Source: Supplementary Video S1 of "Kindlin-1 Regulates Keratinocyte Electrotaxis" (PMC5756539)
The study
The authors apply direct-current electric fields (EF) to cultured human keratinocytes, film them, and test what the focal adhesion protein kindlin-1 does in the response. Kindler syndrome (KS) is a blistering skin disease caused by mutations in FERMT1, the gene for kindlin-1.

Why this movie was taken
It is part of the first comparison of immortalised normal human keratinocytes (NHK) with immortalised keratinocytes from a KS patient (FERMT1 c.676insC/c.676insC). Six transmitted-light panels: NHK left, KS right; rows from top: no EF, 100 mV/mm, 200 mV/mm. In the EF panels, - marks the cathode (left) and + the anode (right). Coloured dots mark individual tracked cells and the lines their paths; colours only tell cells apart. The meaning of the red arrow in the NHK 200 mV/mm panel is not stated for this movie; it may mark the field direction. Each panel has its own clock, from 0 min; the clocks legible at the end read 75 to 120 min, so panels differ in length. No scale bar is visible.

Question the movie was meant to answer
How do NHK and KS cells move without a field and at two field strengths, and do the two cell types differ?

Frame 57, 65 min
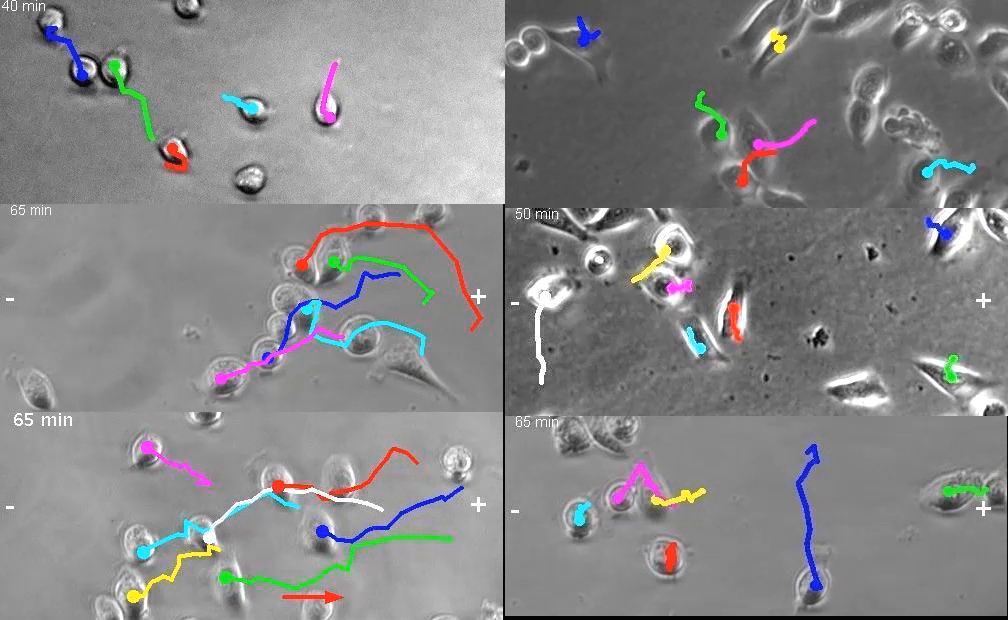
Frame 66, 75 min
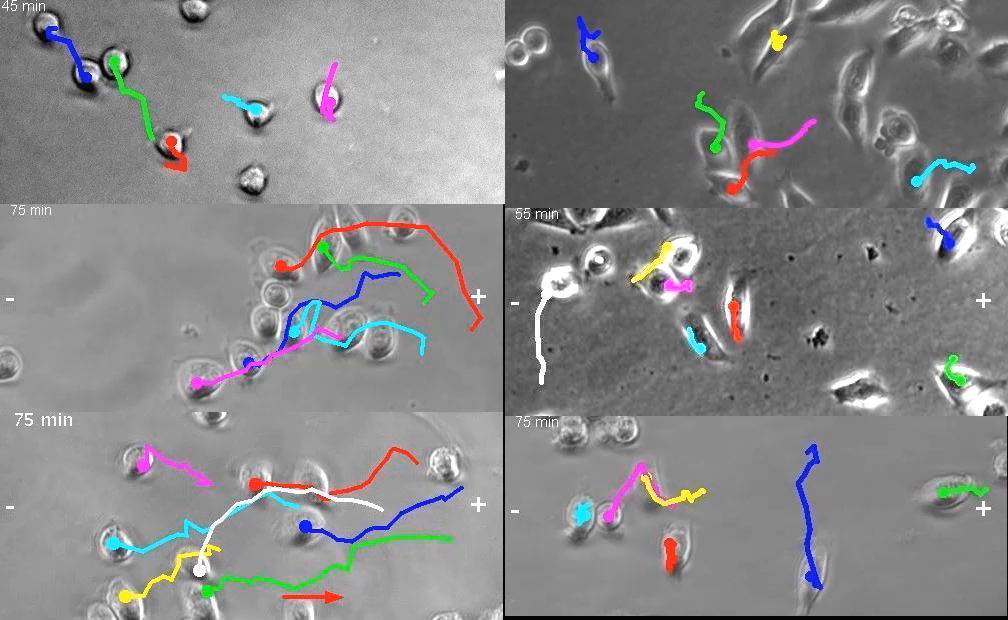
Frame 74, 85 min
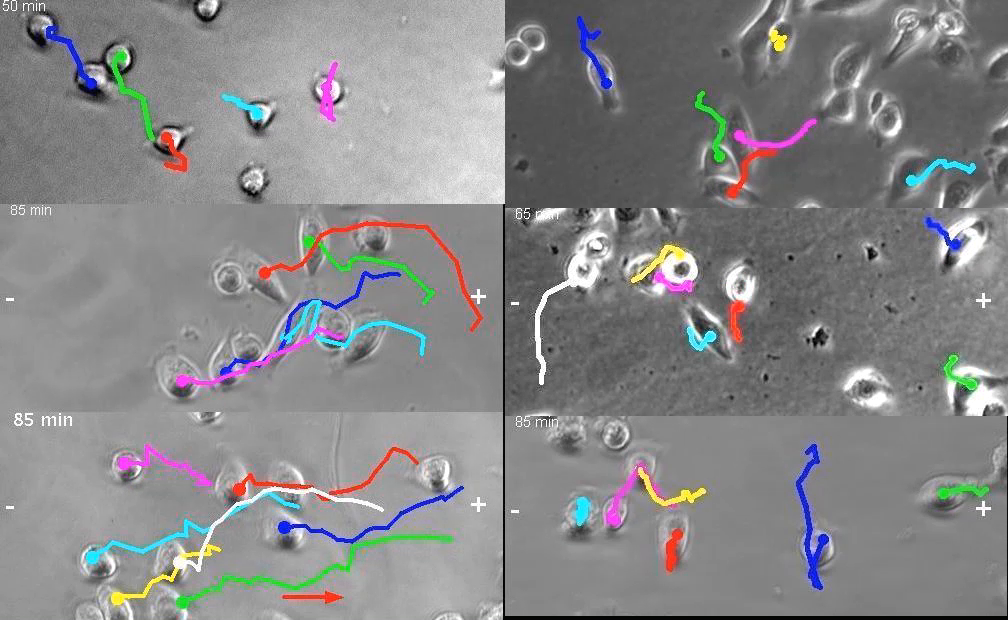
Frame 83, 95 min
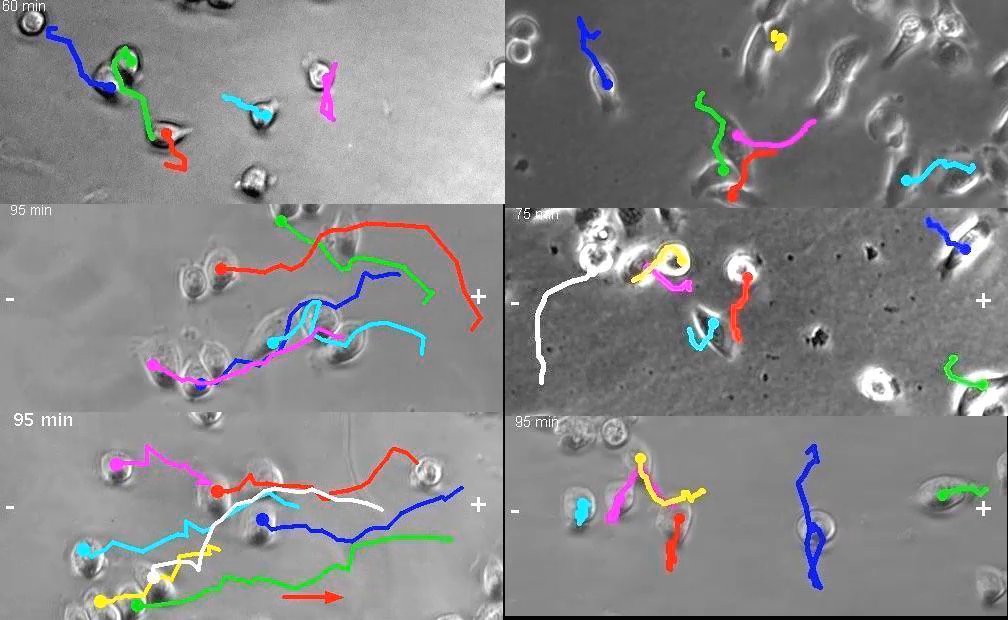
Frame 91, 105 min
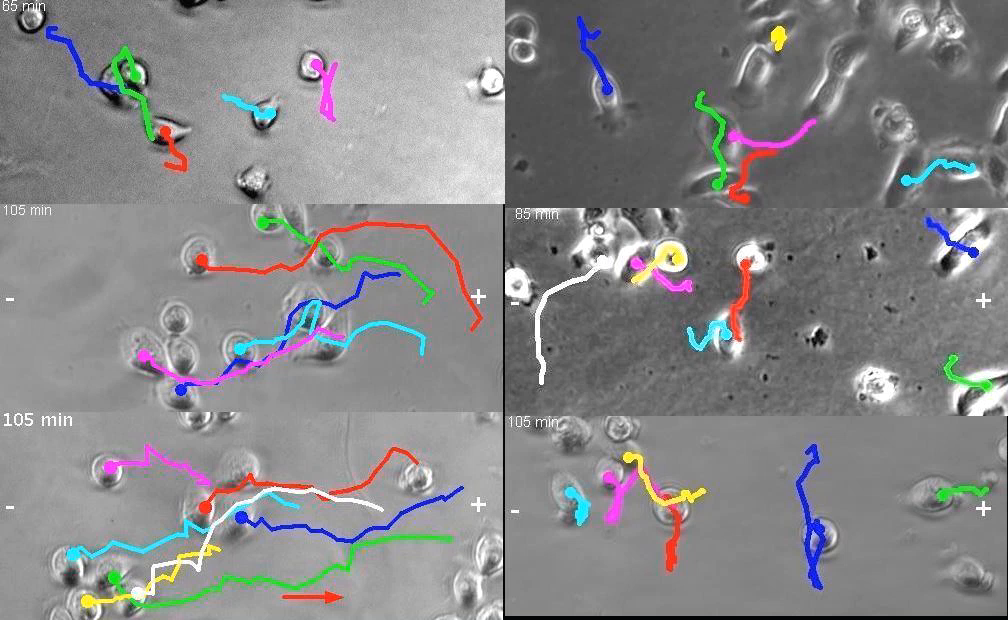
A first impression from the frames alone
Population-wide loss of spread shape in KS cells within a short window, under the weaker field. Seen: most cells start angular or spindle-shaped. Around 55-65 min on the panel clock, a central spindle cell and a distant untracked spindle cell both round up, the large spread cells at the upper edge lose their long arms, and another spindle cell compacts by 80-85 min. One cell had rounded earlier, by 40 min. Many KS cells without a field instead become more elongated during the first half of that sequence. Established: kindlin loss weakens integrin activation and spreading. Inference: cells several diameters apart changing together suggests a shared trigger, such as cumulative field exposure acting on weak adhesions, or a change in medium, pH, temperature or light. An untracked rounded cell later flattens, so at least one rounding is reversible.

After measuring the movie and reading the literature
Kindler cells round up at differing times
In one film of skin cells lacking kindlin-1 in a weak electric field, 5 of about 14 cells pull in or lose an arm around the hour mark, but others did so earlier or later or spread instead, so a single population-wide event is not shown, although a weak clustering cannot be ruled out.

The deciding tests cannot be run: there is one KS field at 100 mV/mm, with no sham chamber, no logged conditions and no field-off period. The cause is therefore untested.

Kindler syndrome (KS) keratinocytes lack kindlin-1, which helps integrins hold the substrate. The first reader saw most cells lose spread shape together near 55-65 min and inferred a shared trigger.

Of about 14 cells followed, 5 retract at or near 50-65 min and only 2 become round, by 65-70 min. Red rounds fast; the lower spindle takes 25-30 min, its aspect ratio falling from 2.14 to 1.31. Debris drifts smoothly and background is steady, so focus or stage jumps do not explain this.

The changes are not population-wide. Green's companion rounds by 25 min, yellow by 35, and cyan compacts at 80. In the proposed window cyan elongates and blue stays spread; upper-left cells respread at 85-95 min. Eight by-eye onsets are not significantly clustered (p=0.14-0.29), although a constructed 6-of-8 cluster is detected. Cover falls from the first minutes, and the sharp step is in the cropped top strip, where cover later recovers.

Some measurements point the other way. Five of eight onsets lie within 15 min, and the test is too small to exclude moderate clustering. The 20% fall in cover over 15 min is the largest of six panels, and KS cells without field gain cover. Contrast and thresholds differ between panels, and KS at 200 mV/mm has no matching fall.

Only 1 of 4 rounded cells here clearly changes shape afterwards, incompletely. At 200 mV/mm, 1 of 6 tracked KS cells alternates repeatedly between spread and round, out of step with neighbours. One of 5 tracked NHK cells without field also rounds, so rounding alone needs neither field nor kindlin-1 loss.

The best reading is individual, unsynchronised retraction, with cells lost at the edge adding a step. Weak adhesion as the cause is inference. The paper already plots net pseudopod retraction in KS cells at 200 mV/mm (Fig. 4b) and shows one KS cell going from compact to elongated (Fig. 3b), but I found no rounding count or spread area. An earlier study of another KS line reports rapid shape changes and fast adhesion turnover without a field. Nothing firmly new remains.

Two presentation faults deserve note: the KS no-field panel jumps back to mid-film at file frames 100-103, and the white track here ends on a newly arrived cell.

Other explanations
1) Panel-wide slow worsening of conditions (pH, temperature, evaporation, light, bath), about 15%. For: gradual cover fall, blebbing, 5 of 8 onsets within 15 min. Against: cyan elongates, blue stays spread, upper-left cells respread; no focus or position jump. Methods passages give 37 °C, custom chambers, agar-salt bridges, no logs. 2) Cumulative field effect, about 10%. For: cover falls at 100 mV/mm but rises without field. Against: no net fall at 200 mV/mm (0.157-0.228); one field each, so untested. 3) Mitotic rounding, about 6% as main cause. Against: neither red (30 min round) nor the lower spindle divides in view; a single longer mitosis is not excluded. 4) Crop and drift alone, about 4%: explains the top-strip step, not red or the lower spindle, which stay in view.

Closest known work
PMC3679067 (opened in passages): another KS patient keratinocyte line without field has reduced spreading, 'many rapid shape changes' and few, fast-turning focal adhesions, steadied by kindlin-1. Same: unstable KS cell shape. Differs: no field, 30 min TIRF films, no rounding timing. PMC5756539 (source, opened): net pseudopod retraction in KS at 200 mV/mm. PMC9106588 (search listing only, not opened): kindlin degradation at mitotic entry; bears on rival 3. Left as new: only the unproven possibility of cover falling at 100 mV/mm. Two searches on fields and rounding or detachment listed no match by title or abstract opening.

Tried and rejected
Synchrony: not significant on by-eye onsets, but not excluded. Focus or stage jump: rejected by debris registration; background median 110-114 throughout. First six-panel segmentation returned nothing, rerun in a check. Touching upper cells could not be segmented apart, so most onsets are by eye. Frame 1 was dropped from panel comparisons because printed labels count as texture. My first draft gave 'partly reversible' without a count; it is now 1 of 4 rounded cells here, incompletely.

